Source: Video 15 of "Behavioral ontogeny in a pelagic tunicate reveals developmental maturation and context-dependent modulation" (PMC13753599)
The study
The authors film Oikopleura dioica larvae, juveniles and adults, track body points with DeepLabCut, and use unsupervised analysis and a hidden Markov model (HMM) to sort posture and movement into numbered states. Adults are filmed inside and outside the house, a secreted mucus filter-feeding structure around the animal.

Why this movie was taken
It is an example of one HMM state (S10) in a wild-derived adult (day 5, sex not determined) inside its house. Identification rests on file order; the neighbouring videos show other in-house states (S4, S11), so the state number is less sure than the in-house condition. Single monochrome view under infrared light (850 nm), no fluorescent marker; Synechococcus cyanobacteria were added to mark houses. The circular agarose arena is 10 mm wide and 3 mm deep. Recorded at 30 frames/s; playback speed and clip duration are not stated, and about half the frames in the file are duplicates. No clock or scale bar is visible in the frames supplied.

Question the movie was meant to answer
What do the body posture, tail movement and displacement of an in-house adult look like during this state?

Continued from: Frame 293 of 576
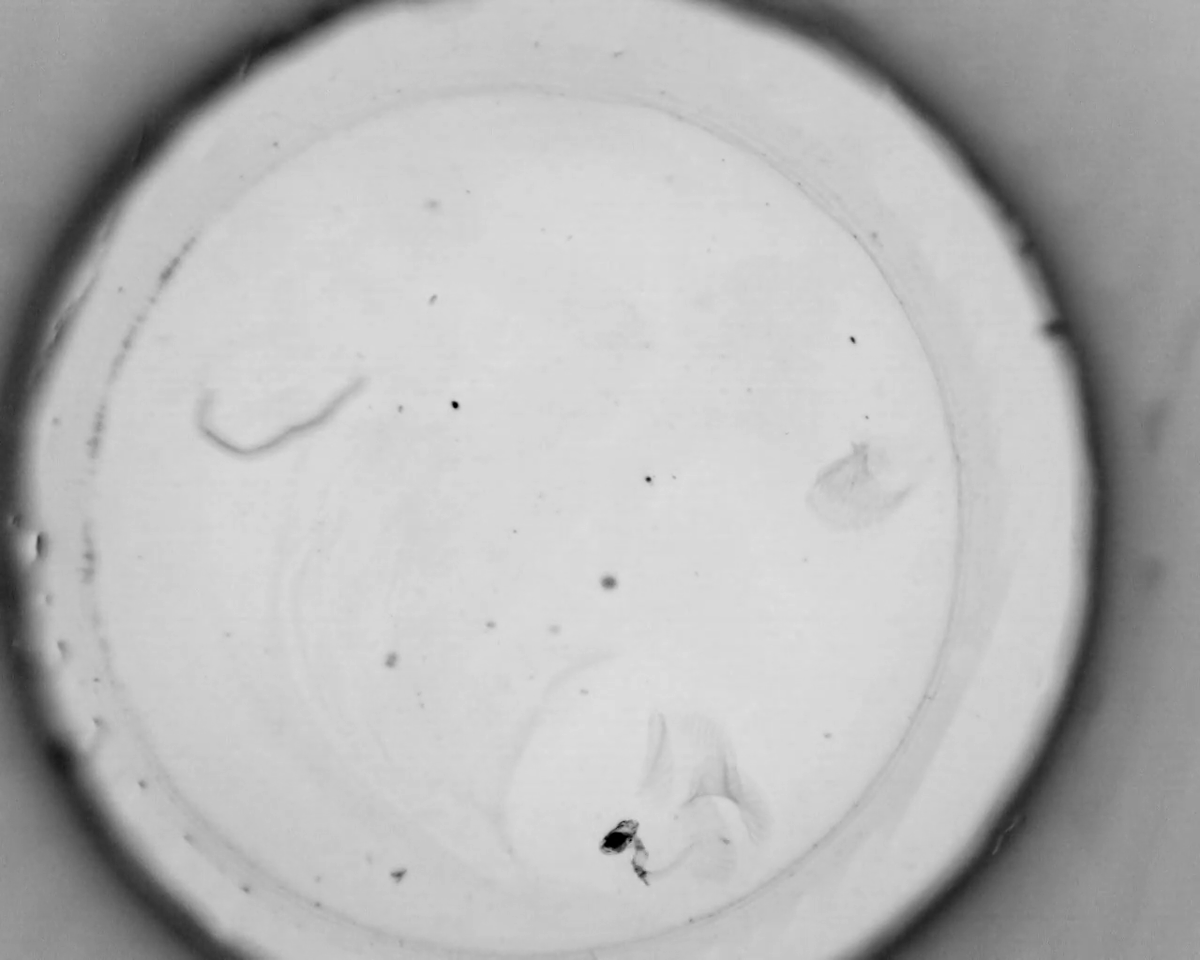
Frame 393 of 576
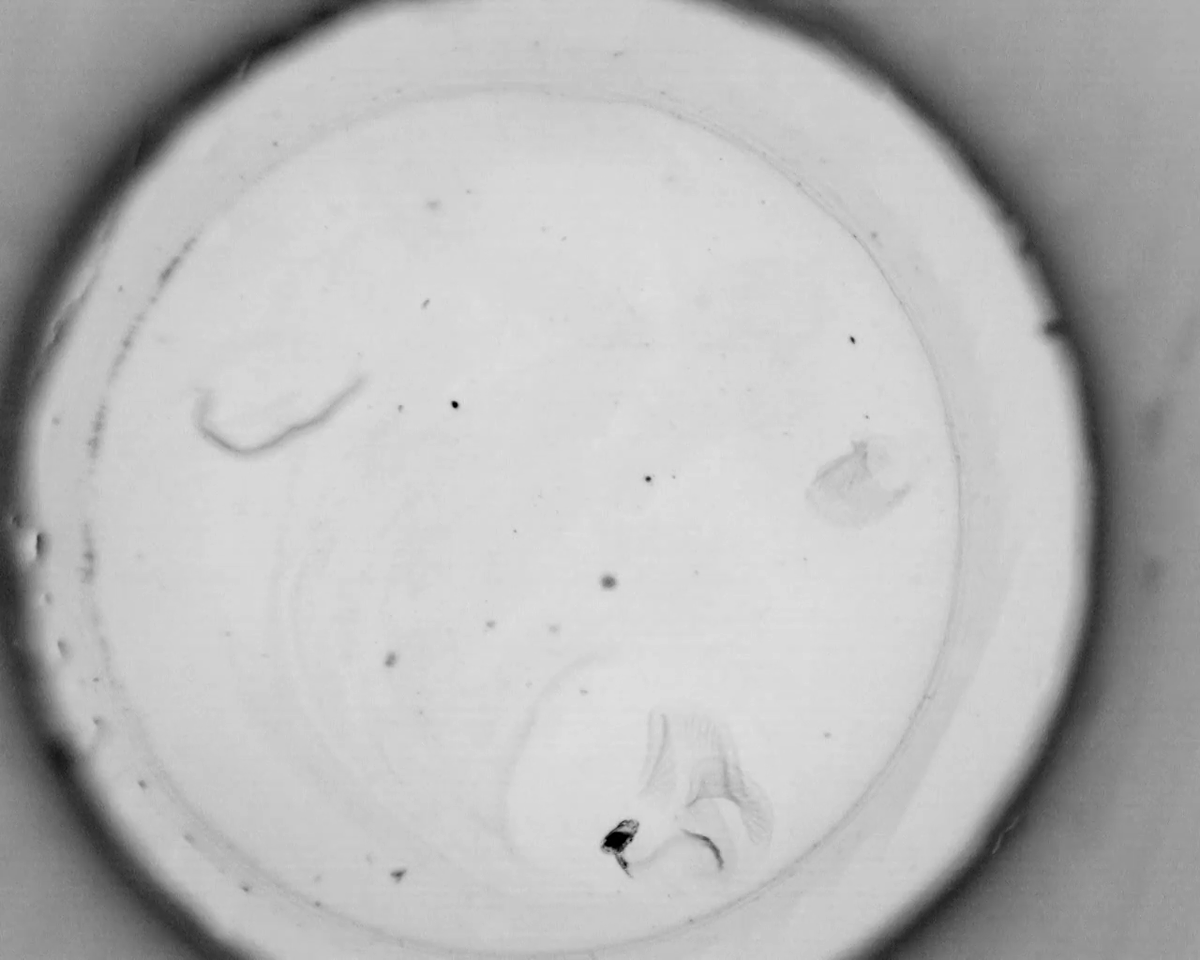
The animal pumps in place without an arrest, but an altered stroke breaks the beat about every 30 file frames (near 313, 342 and 373), roughly once in five beats. Each comes early, jolts the trunk slightly and lets the ribbed folds sag by a tenth to a fifth of a trunk length. The next beats are quick, and the beat lengthens to six or seven frames as the folds tighten. The latest beat is a long one, since the tail has not quite reached the posture it had six frames earlier. Regularly spaced, partial slackening could loosen particles on the filter as a full arrest does in other work (PMC10688231); this role is a guess.

Between these strokes a bend with its edge-on stretch starts at the root, rounds the crest and reaches the far tail while the next forms behind it, so the basic muscle pattern is unchanged.

The ribbed folds are now clearly darker than at the start, by about 40 percent or more, while fixed debris looks the same. The change builds through many beats, with brief dips when the folds slacken, so it is lasting and not a flicker within the stroke. Gradual loading of the food-concentrating filter with cyanobacteria would explain it; thickening or a slow change in tilt could contribute. Water flow and particle capture remain unseen.

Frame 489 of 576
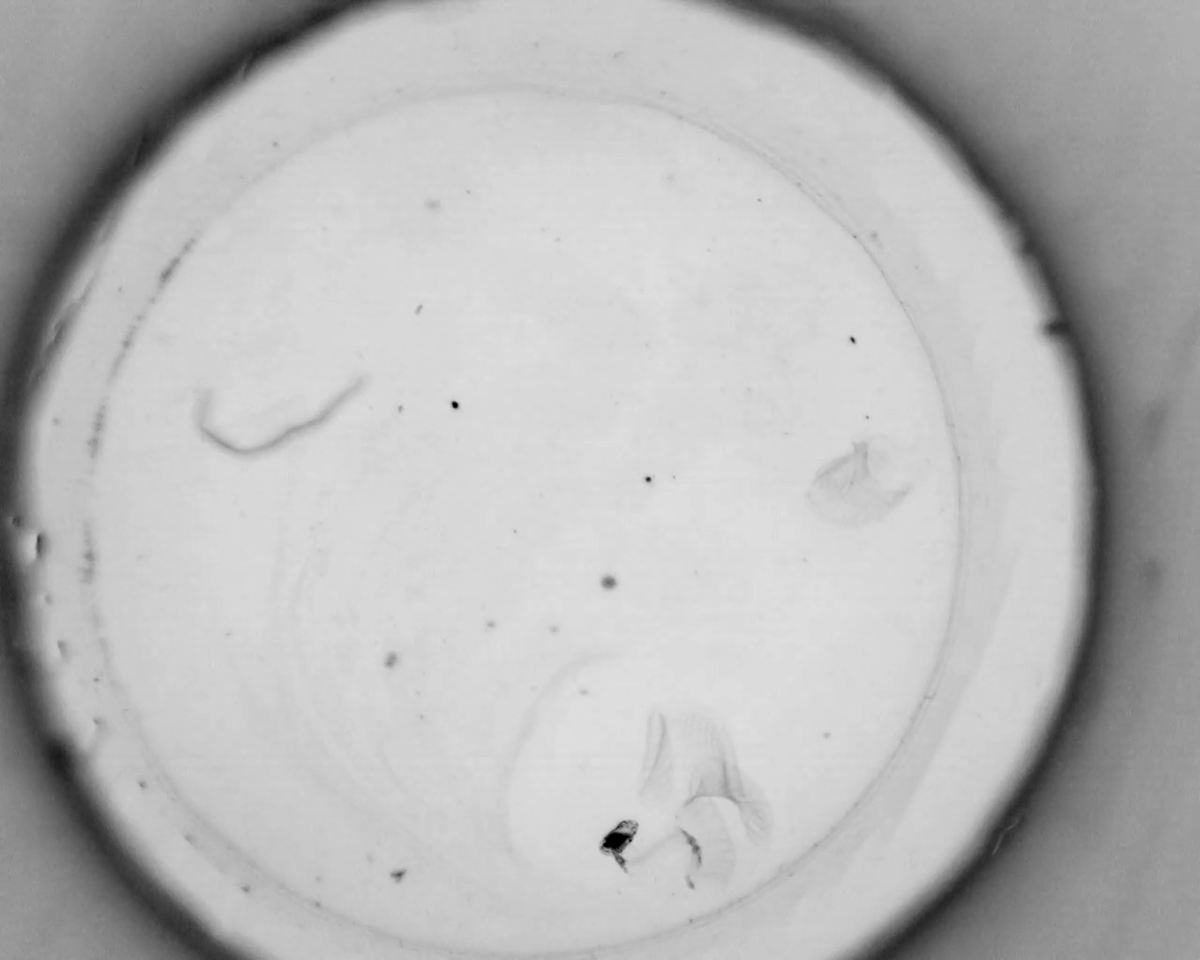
The animal keeps pumping in place, with more frequent disturbances: altered strokes come near frames 397, 421, 453 and 476, every 23 to 32 file frames. The trunk jolts slightly at each. The folds sag little at two of them and by nearly a quarter of a trunk length after the one at 421, so the slackening is graded; the tail never stops. By the current frame the folds are taut again.

The tail is now slightly past the posture it had six file frames earlier, because the beat after the last disturbance was only about five frames. That fits the repeated pattern of quick beats on a slack house and slower ones as it tightens, so muscle timing probably does vary, perhaps with load.

Between disturbances the edge-on bend still forms at the root and moves outward, followed by another before it leaves the tip. This is sustained pumping with brief modulations and not a bout of escape or swimming.

Inside the arched membrane, faint ribs show beyond the tail, clearest when the tail leaves them uncovered. They could be filter ribs or the striated pads on the tail-chamber wall against which the tail seals in other work (PMC10688231). Their coming and going does not by itself show flexing. Flow and feeding remain unseen.

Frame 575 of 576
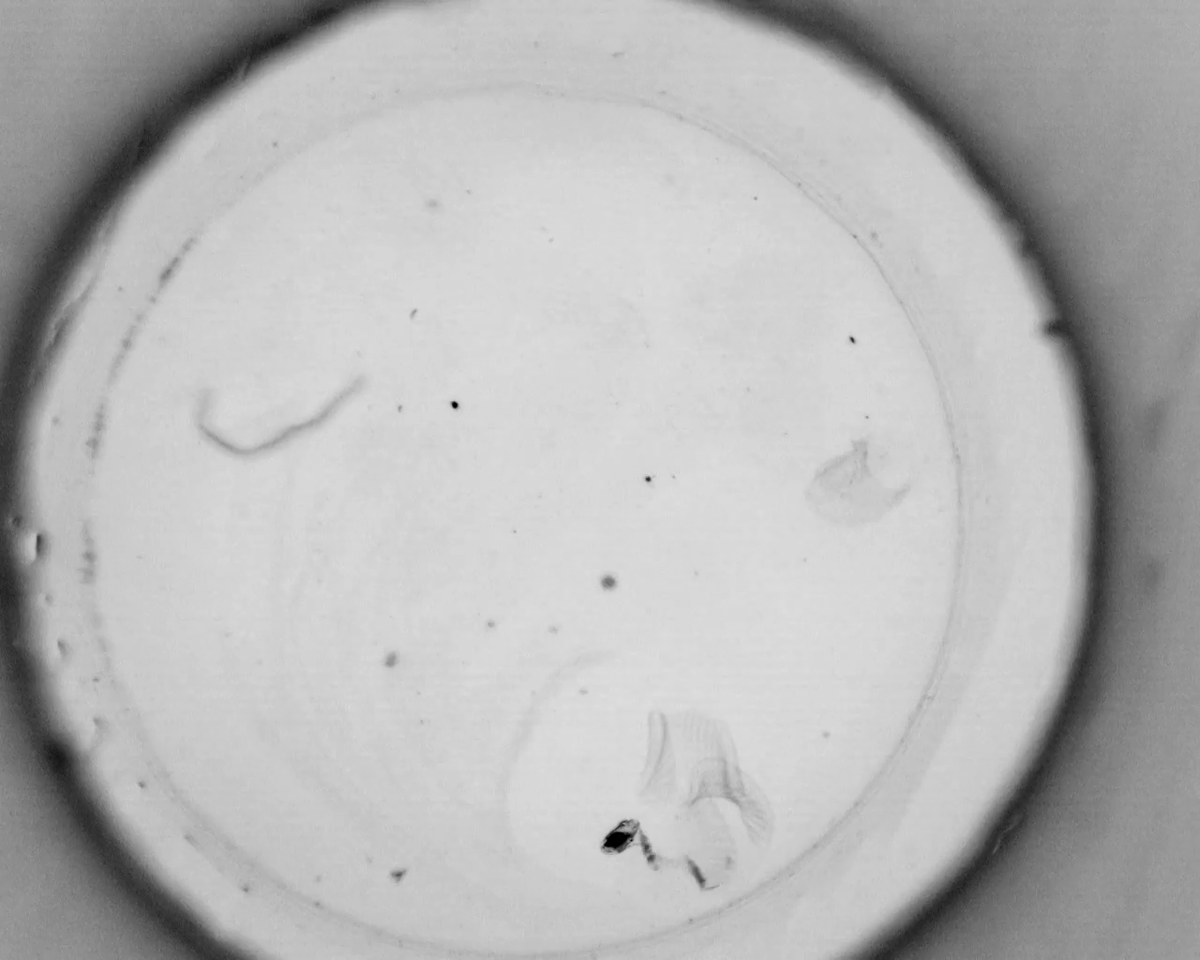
The animal arrests its tail a second time in the clip and then returns to pumping. After an early stroke near frame 507, the next wave stalls at the root, and the tail lies in the same long curve with a hooked tip for about five frames (514–518). The folds and arched membrane again sag by about a fifth to a quarter of a trunk length. They stay slack until about frame 535, while beating has already resumed at five to six frames per beat, then tighten as the beat lengthens to seven and finally about eight. Repeating the same sequence supports a depressurise-and-refill cycle, known from other work to help move trapped food toward the mouth (PMC10688231).

In the current frame the trunk jolts again, with one dark stretch at the root and another on the far tail, probably the start of another altered stroke; the clip ends too soon to tell. Apart from these small jolts the trunk is where it began and does not rock with the ordinary beat.

The ribbed folds end at least one and a half times as dark as at the start, and they did not clear after the arrest. That fits accumulating particles, although thickening or tilt is not excluded. In sum, the state is in-place pumping broken by altered strokes and two short arrests, probably for feeding, with flow and capture unseen.

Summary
The adult uses its tail as a pump inside its mucus house. Bends start at the tail root and move toward the tip, probably as muscle contraction passes along alternate sides of the notochord. In other work such beating draws water through the house filters and keeps them inflated (PMC10688231). A beat takes about six file frames (five to eight), and all frames differ; if each is one exposure at 30 frames/s, this is about five beats per second. The trunk ends where it began.

Pumping is not uninterrupted. About a dozen altered strokes, often 23 to 36 frames apart, come early, jolt the trunk slightly and make the ribbed filter folds sag by up to a quarter of a trunk length. Two of them lead to tail arrests, at frames 214–220 and 514–518, when the next wave stalls at the root and the tail lies in one long curve. Waves restart at once, but the folds stay slack for another 15–20 frames. The folds also darken steadily through the clip.

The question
The movie answers this largely. The posture is a trunk at nearly constant place and angle with a strongly curved, S-shaped tail that twists as it bends and often carries two bends at once (frames 197, 393). The trunk does not measurably rock in ordinary beats; it shifts by a few hundredths of its length at altered strokes and arrests. The movement is a base-to-tip undulation, quicker just after the house slackens and slower as it tightens. Net displacement is negligible. Absolute times depend on an unstated playback speed, feeding is inferred, and the movie cannot show whether the arrests belong to S10 or to another state. Neighbouring in-house clips also contain still periods, so arrests are not peculiar to this one.

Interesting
First, each arrest is preceded by an altered stroke and followed by slack folds that re-tighten. Published work describes the same sequence as depressurisation, backflow and re-inflation, which detaches food from the filter and moves it toward the mouth (PMC10688231). I am confident about the arrest and the sagging; pressure, backflow and transport are inferred. Tracer particles filmed at high speed would test them.

Second, altered strokes without arrests cause smaller, graded slackening, and the beat then runs fast and slows as the folds tighten. They may be partial versions of the arrest, perhaps brief losses of the tail's seal, with beat rate set by back-pressure. My confidence is good for the pattern and low for the cause. Close-up filming of tail contact, with tail-muscle or nerve-cord calcium imaging, could separate load from neural timing.

Third, the ribbed folds end between one and a half and two times as dark as they began, while fixed debris and blank background stay constant. In another in-house clip the filters are nearly invisible at first and darken while the animal beats. Trapped Synechococcus is the likeliest cause; thickening or tilt remains possible. Cyanobacterial autofluorescence, with and without cells, would test it. A speck outside the house drifts about one trunk length over the clip; it may ride a slow circulation, but convection or its own motility could explain it.

